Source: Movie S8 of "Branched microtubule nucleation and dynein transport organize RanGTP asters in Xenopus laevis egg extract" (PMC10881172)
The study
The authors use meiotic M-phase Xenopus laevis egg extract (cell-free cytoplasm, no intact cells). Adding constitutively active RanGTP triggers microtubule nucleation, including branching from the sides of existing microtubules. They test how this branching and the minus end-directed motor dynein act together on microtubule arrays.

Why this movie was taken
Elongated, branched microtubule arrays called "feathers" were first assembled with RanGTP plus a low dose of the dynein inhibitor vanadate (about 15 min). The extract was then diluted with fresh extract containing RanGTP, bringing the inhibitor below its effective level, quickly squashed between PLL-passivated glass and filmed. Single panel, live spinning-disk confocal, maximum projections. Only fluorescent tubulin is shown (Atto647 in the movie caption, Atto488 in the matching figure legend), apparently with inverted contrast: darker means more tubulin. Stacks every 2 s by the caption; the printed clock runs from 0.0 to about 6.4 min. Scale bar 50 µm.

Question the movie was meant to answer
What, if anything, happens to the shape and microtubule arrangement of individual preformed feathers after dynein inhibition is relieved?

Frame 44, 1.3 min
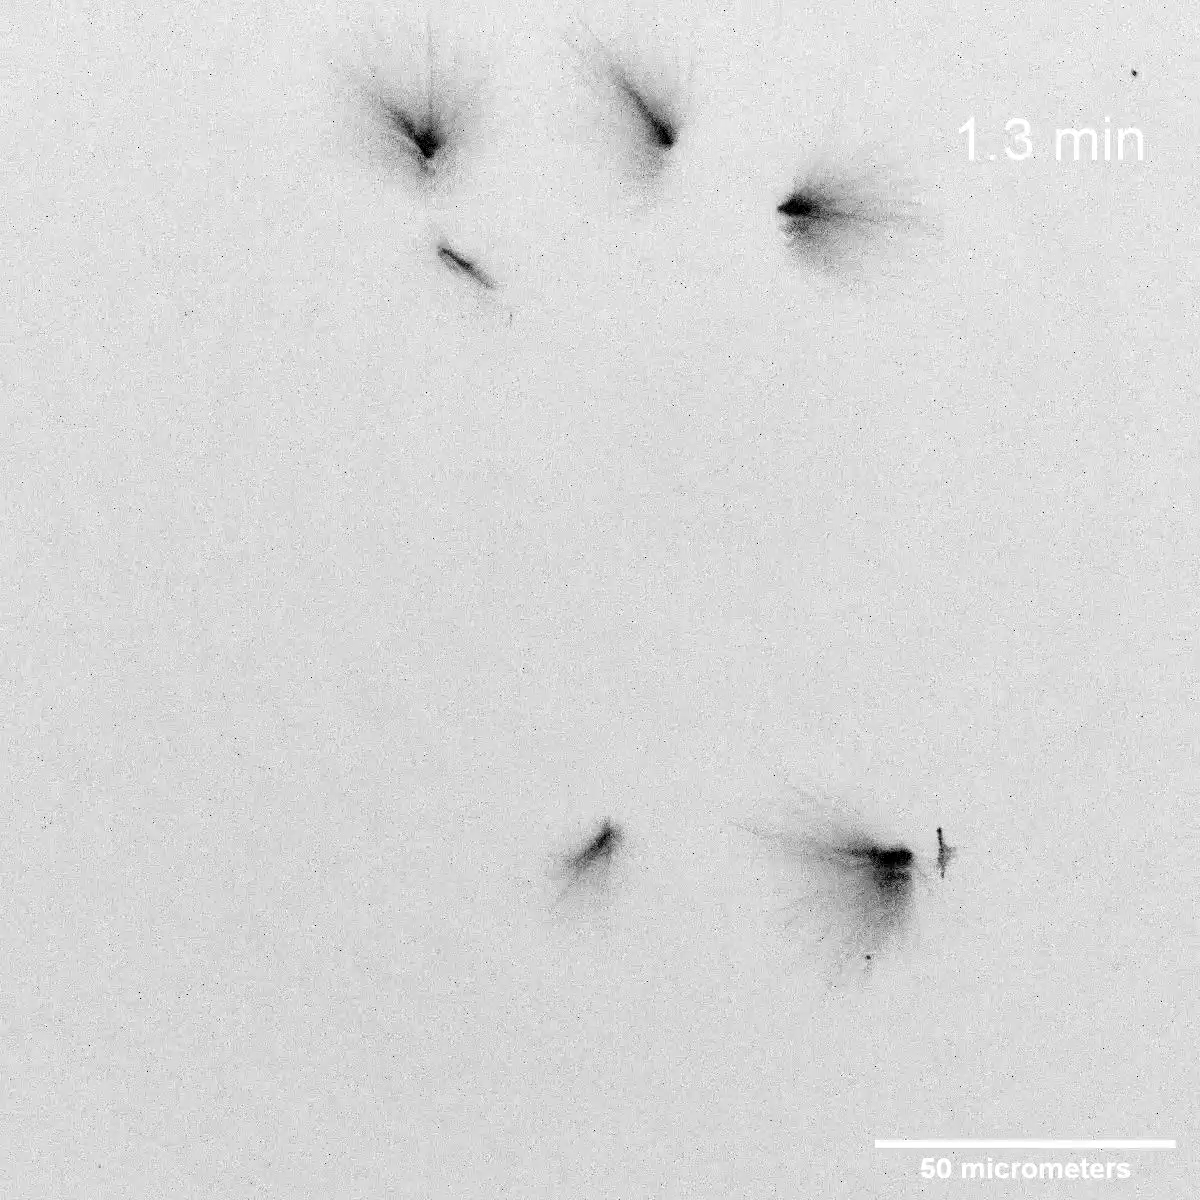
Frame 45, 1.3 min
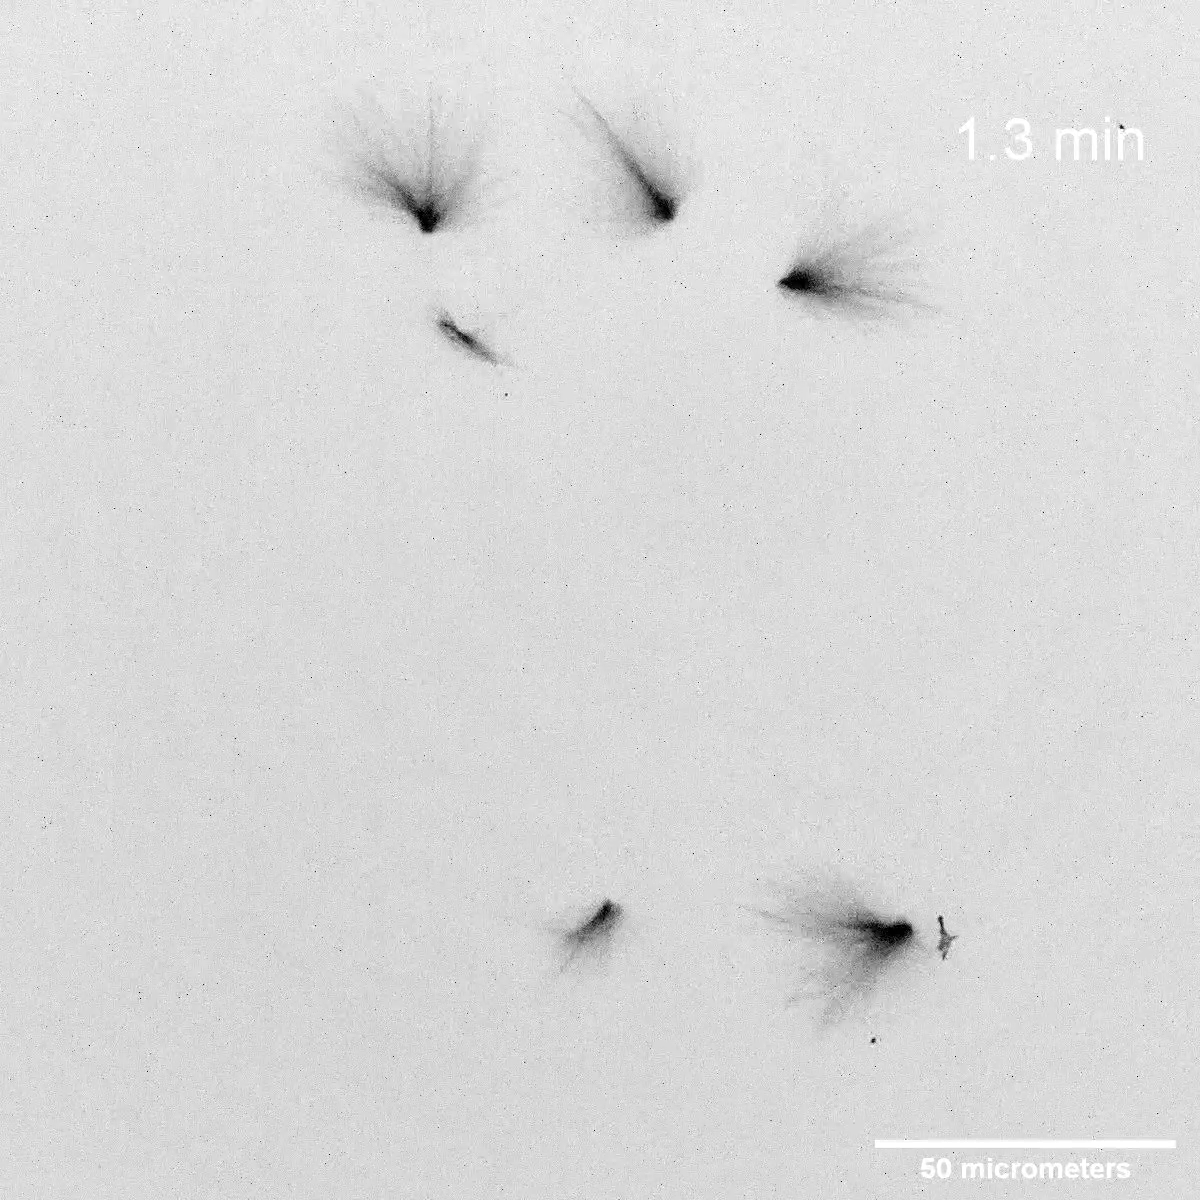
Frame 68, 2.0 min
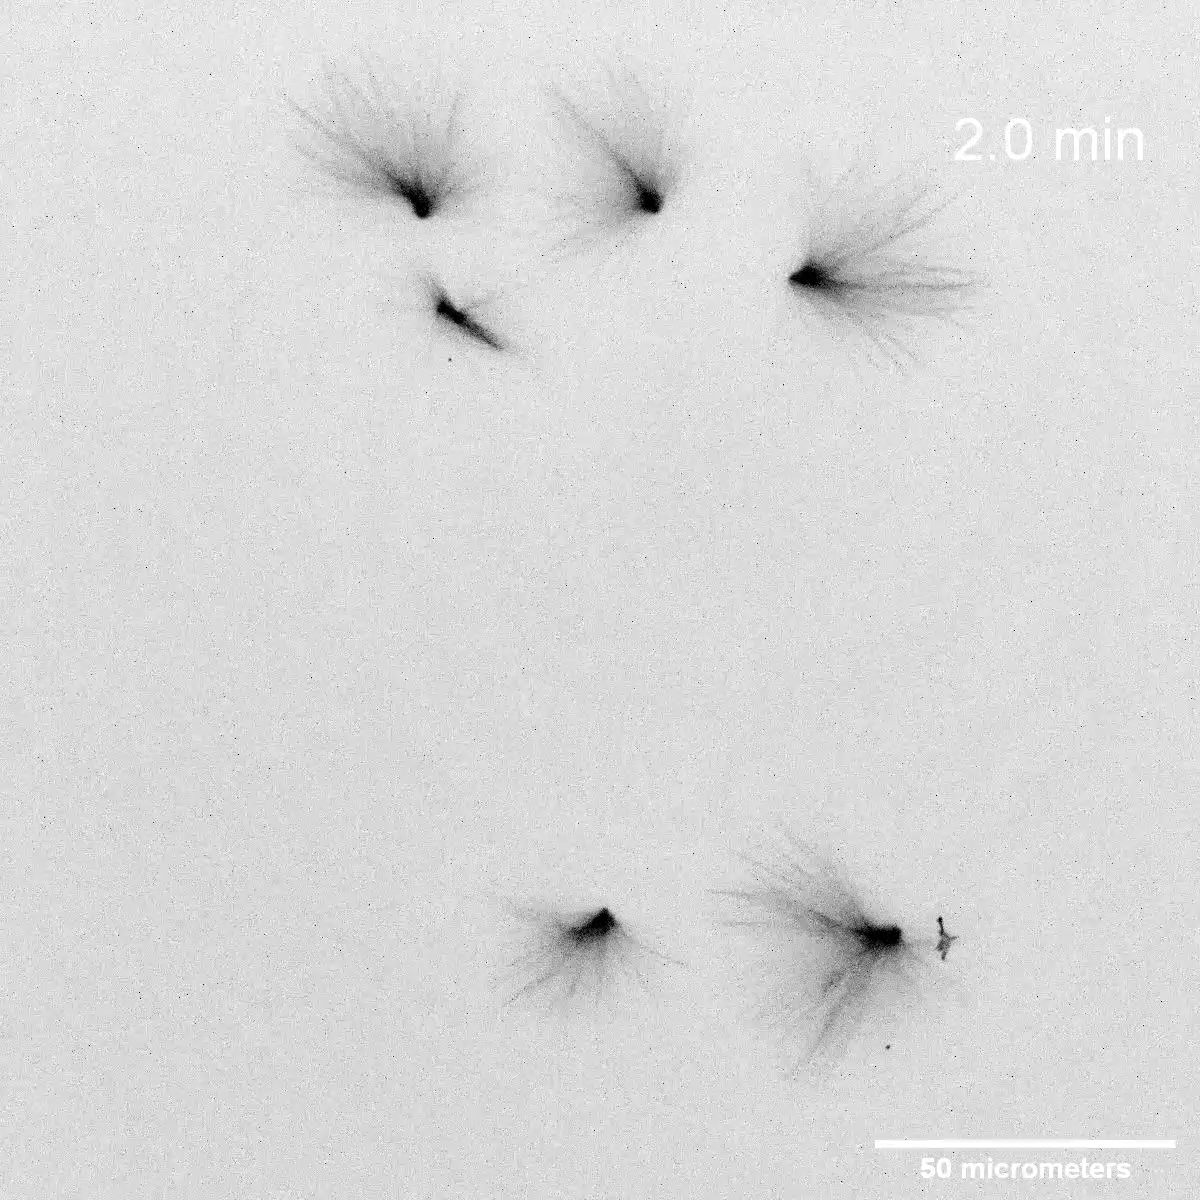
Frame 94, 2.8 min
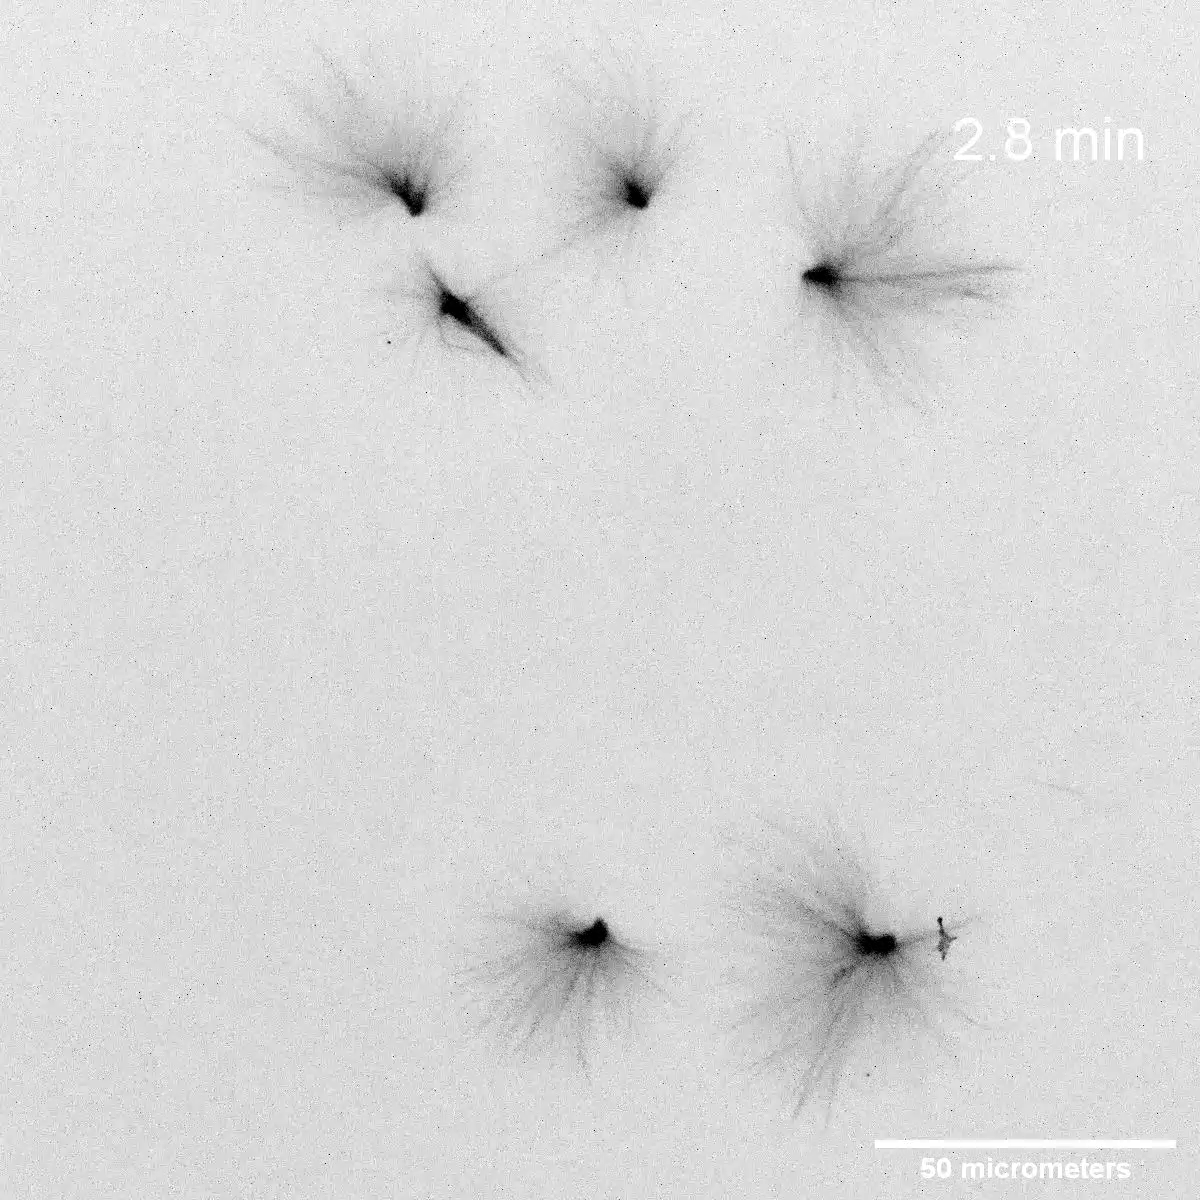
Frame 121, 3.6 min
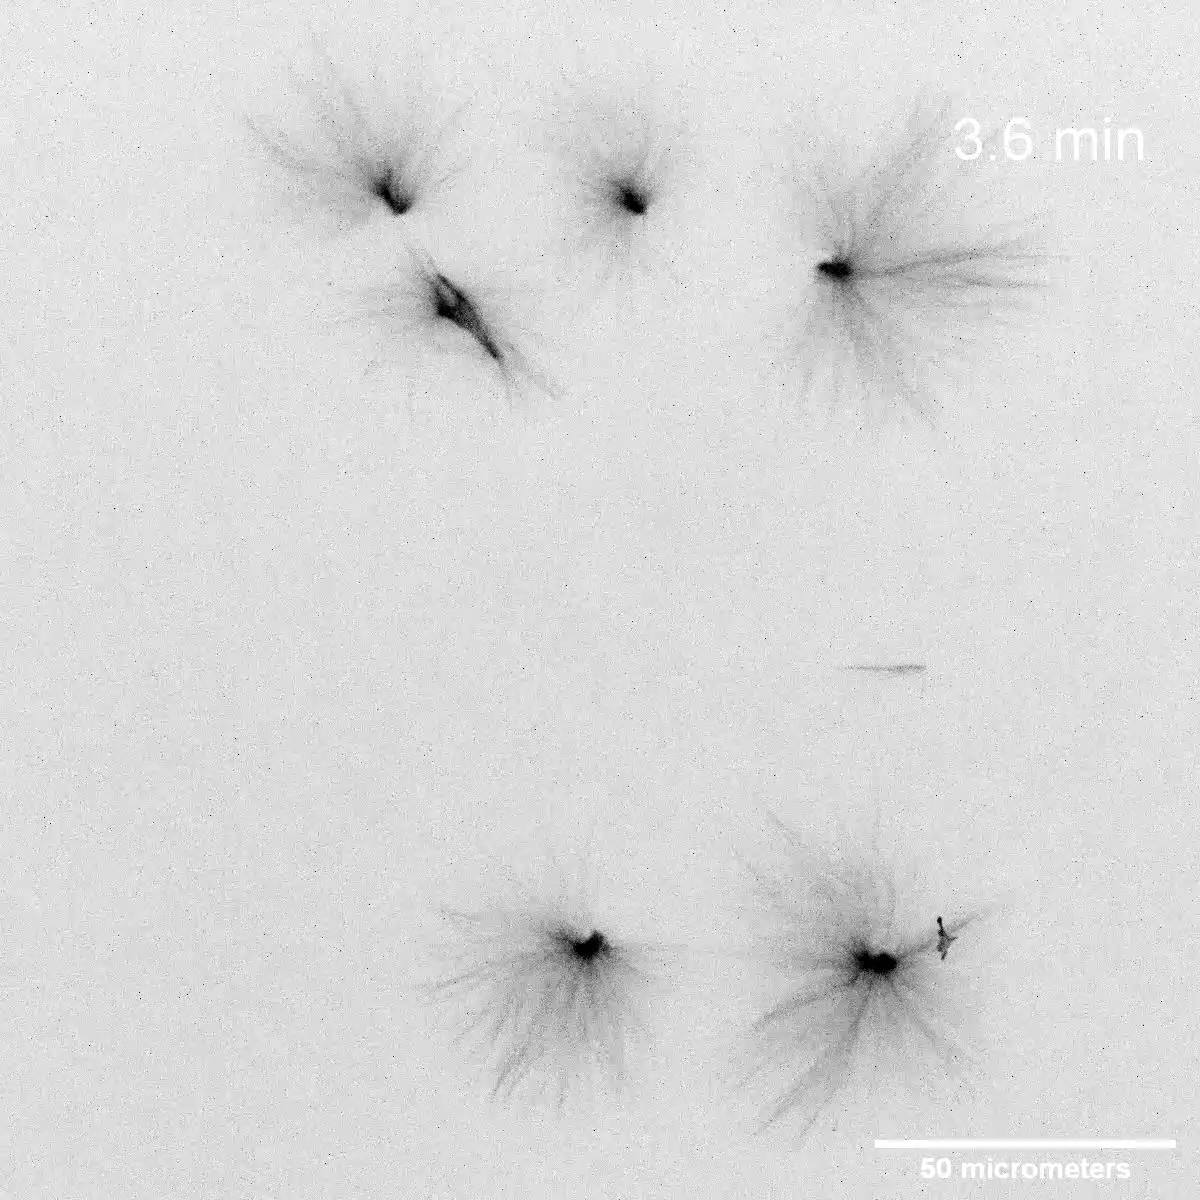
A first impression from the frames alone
A separate tubulin-rich patch moves inward and appears to join the dense core. Seen: besides the main core, a short dark patch lies on one of the fan's thick bundles. I estimate it at about 11 µm from the core near 2.0 min, about 9 µm at 2.8 min and about 6 µm at 3.1–3.3 min. By 3.6 min it can no longer be told apart from the core. The implied approach, about 4–5 µm/min, is relative to the core, which itself moves only 1–3 µm toward its fan. The notes infer minus-end gathering from overall shape; this would be a more direct sign that a secondary cluster is hauled in. Known: dynein with NuMA can carry minus ends along neighbouring microtubules. Inference: the patch is a minus-end-rich node from a branch site. Alternatives are a crossing of bundles that slides inward as they pivot, or an overlap made by the maximum projection.

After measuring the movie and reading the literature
Dense microtubule clump drawn into aster core
In one of five microtubule arrays that were searched, after inhibition of the motor dynein was relieved, a dense clump of microtubules inside the array drew in to its main hub over about two minutes and blended into it; what pulled it was not tested.

One event, in one of five arrays searched, is what this report rests on. The tests that would name its cause cannot be run: the movie shows only tubulin, as maximum projections, with no minus-end or motor label and no live dilution control that keeps dynein inhibited.

The observation itself is real. A dark patch becomes distinct at about frame 65, some 11 µm from the core of the large lower feather, on its lower-left side. A kymograph centred on the tracked core shows one continuous inward stripe. The distance falls from 11.1 µm at frame 68 to 4.8 µm at frame 120. The closing speed is 2.5-4.2 µm/min, depending on method. The patch darkens on the way, is a bump on the core's edge at frames 121-130, and is gone by about 138. The core is saturated, so actual fusion is not resolved.

The first reader understated the core's share. Measured against fixed debris, the patch travels about 2.3 µm/min toward the core and the core about 1.9 µm/min toward the patch: mutual approach, not one-sided hauling. Image correlation makes the patch slower still. Its speed is of the order of the 20-33 nm/s reported for speckles in ordinary asters.

The patch stands out. In a search with outward motion as the null it scores 7.7, against 2.9 for the best outward track in that part of the fan. The other four arrays gave nothing convincing above their own null. Inward streaks that I had read by eye in those arrays are therefore withdrawn as repeats, and I do not claim a general flow from this movie.

A crossing of bundles is unlikely: up to frame 100 the patch is far denser than the bundle on either side, and its angle holds. Capture of a separate small array from another depth remains open, and the rarity of the event leaves room for it. I prefer a local cluster of branched microtubules drawn into the vertex, at about 65%. Minus-end enrichment and dynein are inferred.

The paper reports whole-feather conversion and poleward speckle transport; Figures 6 and S7 do not show this patch. Its simulation, Movie S7, contains a dynein cluster that joins the vertex. Aster coalescence in Xenopus extract and poleward transport of cut minus ends are known. What is left is one clear sighting of a discrete clump entering the vertex of a released feather. NEDD1 or NuMA labelling with single planes in many feathers would test it.

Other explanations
1) Bundle crossing that slides inward as bundles pivot (about 12%). For: neighbouring bundles pivot, and one lies beyond the patch late on. Against: up to frame 100 the patch excess is 25-52 grey levels while the segments outside and inside it are about 1-7 and 4-12, so two such bundles do not add up to it; its angle stays near 140 degrees. After frame 104 the proximal measure rises because the patch nears the core, so this test stops there.
2) A separate small array at another depth that is caught and fuses, or merges only in projection (about 18%). For: small arrays drift through this roughly 20 µm squash, and only 1 of 5 arrays shows a patch, as a chance encounter would. Against: the patch condenses at about 11 µm inside the fan and is not seen entering from outside, though rise from another depth could look similar. Needs z planes.
3) Brightness made by the maximum projection (under 5%): a maximum does not sum planes (inference).
4) Core movement alone: rejected; the patch also moves against fixed debris.

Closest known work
Nearest: PMC10881172 (opened, the source): same system, poleward co-transport of NEDD1 and tubulin speckles by dynein, and whole-feather conversion. Left as new: one discrete tubulin-dense sub-cluster followed into the vertex of a released feather.
PMC4764591 (opened in passages): minus-end clustering by dynein in Xenopus extract and coalescence of isolated asters. Differs: taxol-stabilised microtubules, separate asters or networks.
PMC5706958 (opened in passages): NuMA targets dynactin to cut k-fibre minus ends, which dynein transports poleward. Differs: single cut fibres in mammalian spindles.
PMC10284841 (opened in passages): branched networks around chromosomes organised by motors. Differs: chromosomes, no patch followed.
PMC11812572 (abstract only): dynein-dynactin-NuMA carries minus ends to other minus ends in vitro.

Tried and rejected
Repetition: the inward streaks seen by eye in other arrays' kymographs, and scored up to 6.2, 5.3 and 4.8 in a line search without a null, did not exceed the outward null in the stricter search. I withdraw them as repeats. In a check the first hits for the large lower array (302-358 degrees, scores up to 18.5) were the adhered debris and displaced the patch from the list, so a check was limited to 70-270 degrees; high scores of top-left at 30-38 degrees (5.0 inward, 14.0 outward) lie at a neighbouring array.
Local image correlation: polar and lab frame. A synthetic shift was recovered roughly (expected -1.12, 1.68; got -1.22, 1.50 µm/min), but many fan windows correlated poorly, some moved outward, and the polar version gave about zero or outward motion at 210-250 degrees. It cannot show that the whole fan flows inward or that the patch outruns it.
S1 inhibited-feather kymograph: 15 s sampling, bundles crossing the line and a badly matched vertex; only a weak negative control. In the upper-right array the core changed to a two-lobed shape at frames 164-206 but no patch was seen to arrive.

